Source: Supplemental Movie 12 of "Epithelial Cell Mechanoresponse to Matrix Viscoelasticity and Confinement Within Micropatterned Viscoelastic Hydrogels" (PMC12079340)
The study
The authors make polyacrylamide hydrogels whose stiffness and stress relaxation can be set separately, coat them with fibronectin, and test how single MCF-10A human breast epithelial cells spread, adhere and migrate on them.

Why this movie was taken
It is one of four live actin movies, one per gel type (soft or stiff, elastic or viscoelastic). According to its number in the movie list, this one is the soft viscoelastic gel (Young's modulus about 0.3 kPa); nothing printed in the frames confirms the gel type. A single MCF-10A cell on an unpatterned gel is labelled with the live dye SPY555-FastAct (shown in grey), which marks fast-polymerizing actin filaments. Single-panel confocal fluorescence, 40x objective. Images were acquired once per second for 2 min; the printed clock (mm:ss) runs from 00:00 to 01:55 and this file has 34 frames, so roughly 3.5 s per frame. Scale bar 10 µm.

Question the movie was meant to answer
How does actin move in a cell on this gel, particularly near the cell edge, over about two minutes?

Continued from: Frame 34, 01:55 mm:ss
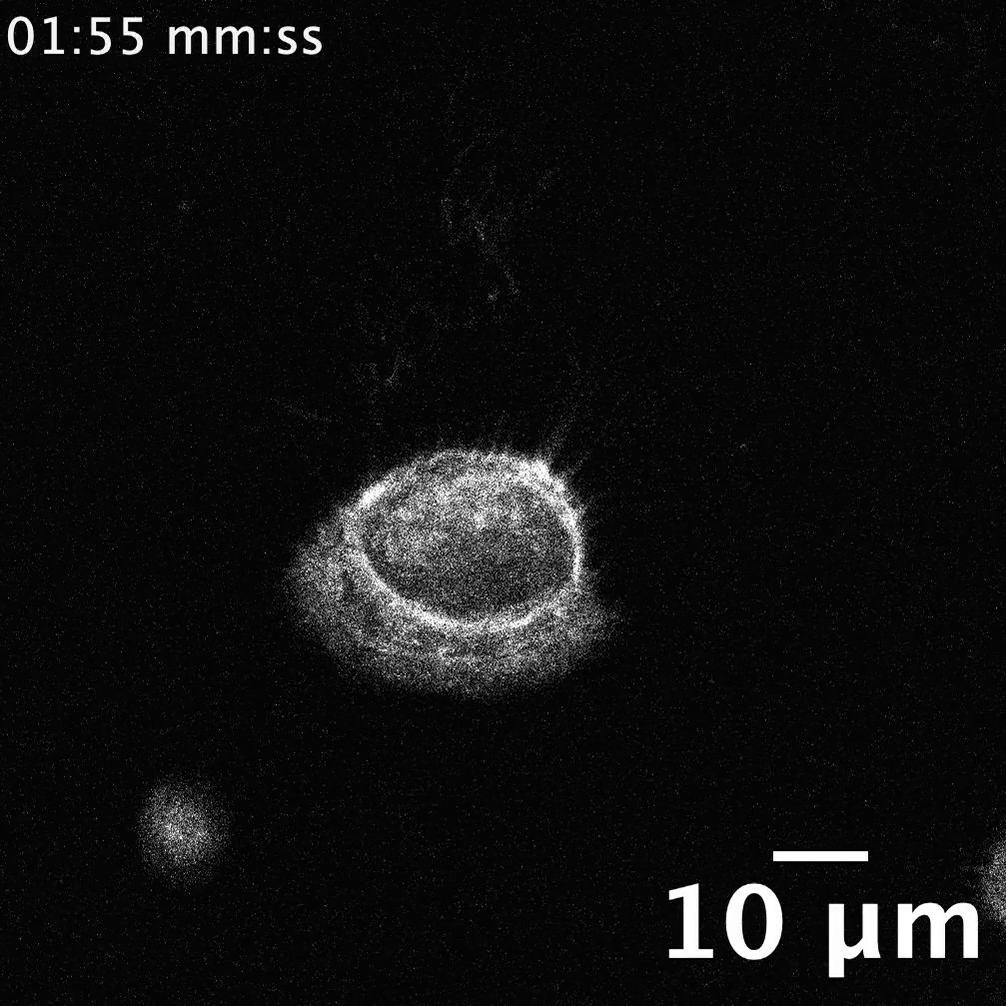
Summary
Crawling cells generally couple actin assembly at the front to myosin-driven contraction at the rear through integrin adhesions. This cell crept forward while shortening. At 00:00 it had a broad lamella on one side, a dense actin ring around the cell body, and pointed rear corners. By 01:55 the mid-rear had drawn in by about 3 µm, the lamella-side corner by about 6 µm and the opposite corner by about 4-5 µm. The lamella-side corner slid steadily, fastest between about 00:30 and 01:20; the opposite corner lost about half its distance in the first 40 s, paused, then yielded again, keeping fibres that probably still tether the membrane. The ring's front arc began to move after about 00:20 and shifted roughly 1.5 µm, and the front edge gained about 1.5 µm, mostly between 00:17 and 00:57. Strands left on the gel just behind the lamella-side corner slid about 1.8 µm away from the cell, while those farthest back shifted only about 0.2 µm, so the gel probably recoiled as traction was released. Contraction of the actin cortex, with adhesions yielding on the compliant gel, is the probable driver; neither myosin nor adhesions are labelled.

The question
Near the front, lamellar actin flows rearward throughout, at about 2 µm/min (near 3 µm/min in the first 17 s), and more slowly, 1-2 µm/min, in the flank beside the lamella-side corner. Bands parallel to the edge can be followed inward for tens of seconds toward the ring, which moves outward to meet them. Because the edge advances at about 0.8 µm/min while the network moves back at 2, actin must assemble at the edge at close to 3 µm/min. In spreading cells of other types, lamellipodia flow at 0.5-7 µm/min and lamellae at 0.05-2.5 µm/min [PMC2535565], so these rates are ordinary. Near the rear, cortical actin moves inward with the retracting membrane and gathers at the blunted corners (01:12, 01:28). Noise and uneven frame intervals of 1-8 s blur individual features, and small focus shifts may alter their sharpness. One cell cannot show what gel softness or stress relaxation contributes.

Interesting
1. The strands nearest the withdrawing corner moved away from the cell, and the shift faded with distance, as a stretched gel would relax. In deformable fibre matrices, adhesion failure at the rear releases stored stretch suddenly [PMC6414652]; here the recoil was gradual. I am confident of the movement, fairly confident of the cause. Traction beads with labelled paxillin, on elastic and viscoelastic gels of matched stiffness, would test it.

2. Lamellar flow was slowest in the flank beside the lamella-side corner, while its edge still advanced. Adhesions there may engage the network more firmly, or its geometry may differ. I am confident of the rates, not the cause. Image talin with actin, and inhibit myosin to see whether both flows slow alike.

3. Actin-positive fibres and strands persist behind the cell as its rear withdraws, and the two corners yielded on different schedules. They are probably retraction fibres and a membrane trail, whose adhesions may differ in strength. I am fairly confident about the fibres, less so about the distant strands. Co-label membrane and integrin, and cut the fibres by laser to see whether the corner recoils.

